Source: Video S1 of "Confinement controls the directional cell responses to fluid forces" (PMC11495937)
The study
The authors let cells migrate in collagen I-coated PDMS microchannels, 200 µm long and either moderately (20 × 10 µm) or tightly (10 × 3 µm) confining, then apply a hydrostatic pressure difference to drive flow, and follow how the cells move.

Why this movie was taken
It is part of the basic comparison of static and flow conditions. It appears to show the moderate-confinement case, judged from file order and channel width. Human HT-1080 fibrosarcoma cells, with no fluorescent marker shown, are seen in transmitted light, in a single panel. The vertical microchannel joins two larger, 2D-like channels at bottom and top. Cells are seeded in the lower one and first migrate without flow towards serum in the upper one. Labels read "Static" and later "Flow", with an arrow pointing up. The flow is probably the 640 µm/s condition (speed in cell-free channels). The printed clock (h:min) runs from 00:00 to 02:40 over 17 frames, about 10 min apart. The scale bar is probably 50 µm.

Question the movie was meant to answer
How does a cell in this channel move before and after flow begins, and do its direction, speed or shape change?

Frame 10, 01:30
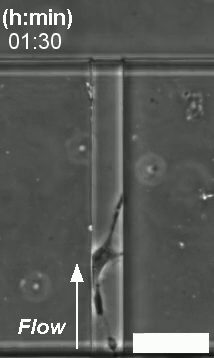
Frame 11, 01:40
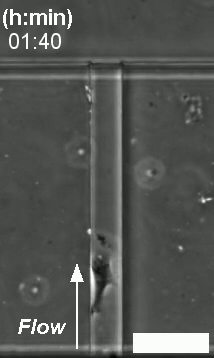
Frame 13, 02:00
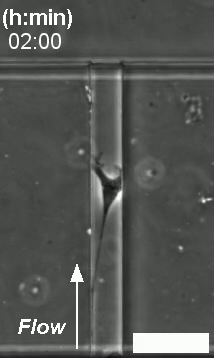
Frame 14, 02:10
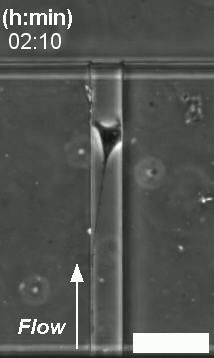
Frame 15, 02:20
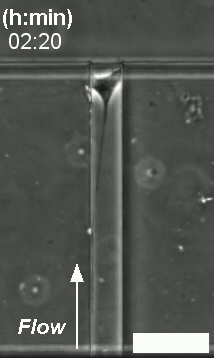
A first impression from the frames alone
After flow begins, stop-and-go movement becomes an almost steady glide with a nearly conserved two-wall shape. Seen: in static medium the body advances, retreats and advances again. After 01:40 it gains about 20 µm, then roughly 32-35 µm in each of the next three 10 min intervals (rough readings, assuming a 50 µm bar). Through 01:50-02:20 it keeps the same plan: a corner on each wall, concave edges and one trailing strand. Inference: the change may lie more in persistence and regularity than in peak speed, since the static front also lunged 25-30 µm in 10 min. The cell may have settled into a self-sustaining mode in which two wall contacts pull and the rear yields at a steady rate. Flow could trigger that mode, stabilise it or merely coincide with it.

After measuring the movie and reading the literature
Steady half-hour glide, but not clearly from flow
In one filmed cancer cell in a wide microchannel, the body first slid back slightly after the flow label appeared and then ran about 33 µm in each of three 10-minute steps with a changing triangular shape; nothing here shows that flow caused this, and an ordinary burst of migration is the simpler reading.

First, what could not be tested: there is no static movie of a wall-bridging cell, no medium-exchange control and no fast sampling. The evidence is one cell in one movie, and three of its five steps under flow.

The reader saw a fibrosarcoma cell change from stop-and-go motion to a steady glide of fixed triangular shape once flow starts. After correcting small image shifts, the last three steps inside the channel are indeed nearly equal, about 34, 33 and 32 µm per 10 min. All 12 ways I defined the body agree to within a range of 2.5 µm. This is real and not drift.

The link to flow is weaker. In the first full interval under the 'Flow' label the cell retreats by 5-13 µm in all 12 definitions, then recovers 19-28 µm. Over all five steps from the first flow frame the scatter is 17-20 µm, about as large as before flow. In the reader's favour, net advance rises from about 30 to 136 µm/h, no static triplet is as regular, and a correlated random walk rarely gives one so fast and uniform (0.1-2.6%). But the pattern was picked after viewing.

The shape is kept only in outline. The lead passes from the left corner to the right (offset +18 to -11 µm) and the front notch shallows from 15 to 8 µm. A thin tail stretches behind and a separate fragment remains, so a rear yielding at a steady rate is not what is seen.

The static comparison may be unsound: a pale thin cell fills frames 2-5 and a darker, larger body appears from frame 6, although the authors mark one cell. In the tight-channel movie the static cell advances in four of four steps, but less evenly.

The source figure shows this very cell but not the frame of the retreat. Its population data say flow leaves moderately confined HT-1080 cells largely unaffected, some static cells exceed 200 µm/h, and actin and myosin ratios stay flat. Against my reading, blocking CCR7 raises reversal in these channels under flow, so flow-linked signals may support downstream movement. Fresh serum medium given before flow is a further confounder.

The nearest opened work describes spontaneous switching into steady movement on one-dimensional lanes. I judge an ordinary persistent run of a polarised, wall-bridging cell most likely. A special mode triggered or stabilised by flow is untested.

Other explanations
1. Flow helps sustain the downstream run, for instance by CCR7-ligand gradients (about 17%). FOR: run is downstream and starts within 20 min of onset; Fig 2A: blocking CCR7 raises reversal in moderate channels from about 20% to about 50%; AD-MSC go faster with flow (Fig S1H). AGAINST: no gain in HT-1080 velocity with flow (Fig 1E) and reversal in moderate channels no lower under flow than static (Fig 1F); first flow interval is a retreat.
2. Medium exchange, not flow (about 13%). FOR: Methods state that medium was replaced by fresh medium with 10% FBS and flow then started; the field shifts at frames 10 and 11, as handling could produce. AGAINST: its time in this movie is not given.
3. Passive drag (under 5%). FOR: same direction as flow. AGAINST: about 0.05 µm/s against flow of hundreds of µm/s; wall protrusions lead; first flow interval goes upstream. Local flow around this cell was not measured.
Two caveats that combine with any of these:
4. Two cells in the static part (perhaps 35%). Frames 2-5: pale thin cell on the left wall; from frame 6 a darker, larger body near the entrance, a remnant higher on the wall, other material at the mouth. Against: the authors' arrowheads follow one cell through frames 3, 5, 7, 9. Not resolvable at 10 min.
5. Aliasing: stops shorter than 10 min would be invisible. Not testable.

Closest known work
NEAREST OPENED: PMC11062138, review of mesenchymal migration on 1D micropatterns. Same: spontaneous transitions, without stimulus, between oscillatory states and a moving state with steady length. Differs: flat lanes, mainly MDA-MB-231, no side walls, no flow. Left as new: only that one HT-1080 cell bridging two side walls shows three near-equal steps, 10 min after flow onset.
PMC11495937 (source, opened): same cell and no mean effect of flow; regularity not analysed.
Abstracts only, not opened: PMC4328143, stochastic switch to a fast, persistent, shape-invariant mode, but amoeboid zebrafish cells; PMC5310897, osteoblast motility raised mainly in the first 30 min of shear, whereas here the first 10 min was a retreat; PMC5253685, lymphatic-like shear raises tumour cell motility through YAP1.
A search for two-wall bridging in wide channels found no match; searches covered open titles and abstracts only.

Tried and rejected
Border-dominated registration under-reported the shift; landmarks were used instead (the fourth landmark disagreed and the median absorbed it). Largest-component masks with tails gave misleading centroids; replaced by opened masks and a distance core, then 12 body definitions compared. An earlier figure of 12 µm for the first flow retreat is one definition; the range is 5-13 µm. Two automatic trackers failed on the tight-channel movie; a seeded edge fit worked. Darkness and size before and after frame 6 suggest but do not prove a change of cell. Flow decay and image drift rejected as causes.

